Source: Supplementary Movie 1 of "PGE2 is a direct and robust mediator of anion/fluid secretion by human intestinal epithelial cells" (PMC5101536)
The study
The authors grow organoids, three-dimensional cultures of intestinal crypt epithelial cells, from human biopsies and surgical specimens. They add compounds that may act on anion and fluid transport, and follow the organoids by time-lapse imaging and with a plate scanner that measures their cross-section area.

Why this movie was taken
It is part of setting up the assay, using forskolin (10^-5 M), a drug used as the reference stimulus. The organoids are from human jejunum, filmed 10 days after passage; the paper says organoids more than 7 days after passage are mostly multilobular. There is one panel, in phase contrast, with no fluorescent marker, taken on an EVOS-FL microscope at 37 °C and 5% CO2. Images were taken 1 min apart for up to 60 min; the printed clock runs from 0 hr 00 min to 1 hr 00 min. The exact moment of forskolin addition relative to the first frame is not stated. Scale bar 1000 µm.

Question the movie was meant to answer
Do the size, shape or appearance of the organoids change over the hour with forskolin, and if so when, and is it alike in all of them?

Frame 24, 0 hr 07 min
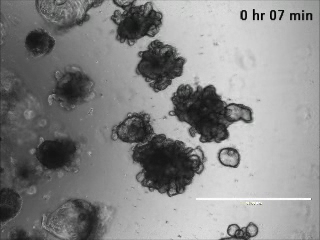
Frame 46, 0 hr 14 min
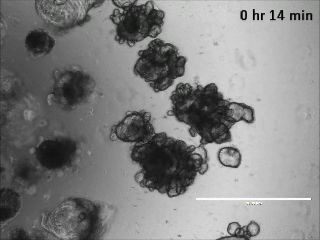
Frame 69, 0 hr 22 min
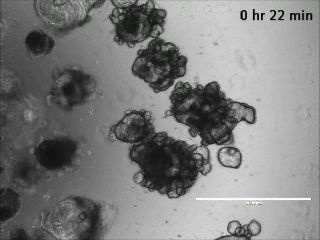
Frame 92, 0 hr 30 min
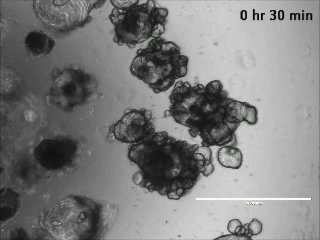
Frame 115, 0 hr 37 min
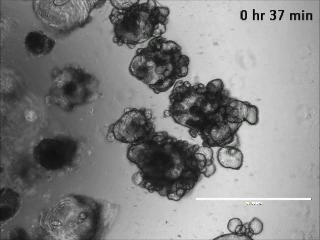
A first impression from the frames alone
The free cyst grows one way: the sides facing its large neighbours stay put while the opposite sides, including the blunt corner, advance. Seen: in the fixed close-up, the cyst edges facing the central organoid and the densest organoid's outer cysts stay at nearly the same position from start to end. Almost all widening occurs on the two opposite sides, so the cyst's centre shifts away from its neighbours. The blunt corner lies on the advancing side, where no neighbour is visible, which weakens the notes' idea that a neighbour restrains it there. Inference: the swelling neighbours may compress the gel between them and push the cyst while it inflates. Alternatively, its near walls may be anchored in stiffer gel, or its far wall may be thinner. If pushing is the cause, organoids in one gel drop are not mechanically independent, which matters for area assays.

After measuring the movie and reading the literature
Swelling gut organoids can shove close neighbours
A small hollow gut organoid first swelled outward on every side, then, as larger swelling neighbours closed in, its near sides stalled or backed up and it shifted away; in a second movie an organoid jumped towards a neighbour that collapsed and drifted back as that neighbour refilled.

The decisive tests, beads in the gel, focal stacks and a passive tracer cyst, cannot be run on these files. The cause in the main movie is therefore inferred, from one cyst.

That cyst does end up enlarged mostly on its far side, and nearby debris rules out drift. But the first reading misses two phases. For about half an hour every wall advances, including those facing the neighbours (N 0.66, NW 0.63, W 0.42 µm/min). Then north slips back (-0.41), north-west, north-east and west stall, and south doubles its speed (0.55 to 1.07). North-south widening slows while the midpoint starts moving south: translation added to inflation. An internal fold independently moves north, then south. The change comes as the projected gap to the central organoid closes.

Several measurements do not fit neatly. East slows rather than quickens, the eastward shift is largest before contact, and west stalls while its gap is still open. Two other cysts, attached to a swelling body, also slow at 20-26 minutes. Separate cysts in Movie S2 can grow unevenly too. One-sidedness and slowing alone are therefore not diagnostic; the reversal with far-side speeding is the informative part. Debris near the far wall stays still, so long-range gel displacement is unsupported, though the debris may be in another plane.

Movie S2 offers an unplanned release test. When the upper of two cysts with no resolvable gap collapses at about 284 minutes, the lower one jumps 1.2 px (about 2.9 µm) towards it within about six minutes relative to control cysts. It then drifts back, to -0.25 px by 312 minutes, as the collapsed neighbour's wall re-advances. Forty-seven placebo windows contain no comparable move in that direction, and six controls treated as targets differ by at most 0.16 px. An earlier collapse of the same cyst, with a visible gap, gave no coherent shift. So 1 of 2 collapses shows coupling, consistent with short range but resting on one event each. Elastic release and adhesive pulling are not separated. Movie S4 is only suggestive because of frame motion.

The paper's Figs 1 and 2, Supplementary Fig. S3, text read and supplement text do not report this. The nearest paper I opened describes chick intestinal organoids colliding and fusing in Matrigel. What remains new is passive, minutes-scale displacement during swelling, with a jump and return on collapse and refilling. It is a modest case of a known kind. Any effect on area assays is untested, and the authors' 30-minute readout on day-one spheroids may largely avoid it.

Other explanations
1. Optical overlap hiding near walls (about 10%): explains an apparent N/NW stop, not the S speed-up or fold reversal.
2. Intrinsic asymmetry, anchored near wall, thin far wall or stiffer gel (about 10% as main cause of the late phase; likely contributor early): E and SE lead from the start, E-W shift is greatest before contact, and separate S2 cysts have uneven sides, e.g. bot E 8.2 vs W 5.2 px, not drift-corrected. Does not predict a reversal.
3. Long-range push through gel from the start (under 10%): near walls first advance towards neighbours, nearby debris stays still, and in S2 the lower cyst of the pair advanced more on its facing side (N 7.4 vs S 5.2 px, 30-120 min). The upper cyst did the opposite (facing S 4.8 vs N 9.6), so this comparison is mixed; neither is drift-corrected.
4. Drift or focus step (about 3%): debris steady.

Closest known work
Nearest opened: PMC6514079 (keyword passages): chick intestinal organoids in Matrigel bump into each other through growth and movement, and fuse; authors warn this affects morphology. Same: collisions in gel. Left as new: passive, minutes-scale displacement during drug-induced swelling, and a jump with return when one partner collapses and refills.
PMC10937908 OrgaSegment (keyword passages): forskolin swelling; the passage found mentions neighbouring organoids only for segmentation.
PMC10189430 and PMC13178435, abstracts only: spheroid fusion in viscoelastic gels, and neighbouring tissue as a dynamic boundary; general principle.
Seven searches found no direct match; that is a limited search.

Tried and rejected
- Closed-contour tracker cut into the N/NW wall late; replaced by rays.
- S2 threshold segmentation found no objects: failed method, not a negative.
- Raw S2 wall recoil includes about 1 px drift; redone with control cysts.
- First S2 collapse (about 158 min): partner minus controls +0.57 to -0.40 px across probes, no coherent shift.
- S4: a lobe reaches y 199.3 then backs to about 197 as the next cyst arrives, but far debris moved +2.25 px in y, near debris about -0.4 to -0.7, so not claimed.
- Debris as gel marker: no displacement near the far wall, depth unknown.
- Bottom cysts of the main movie: attached to a swelling body and rays are from a fixed point, so not a clean neighbour-free control; they show that wall slowing at 20-26 min is not specific.
- Two-segment fits always return a break, so break times alone are weak evidence.

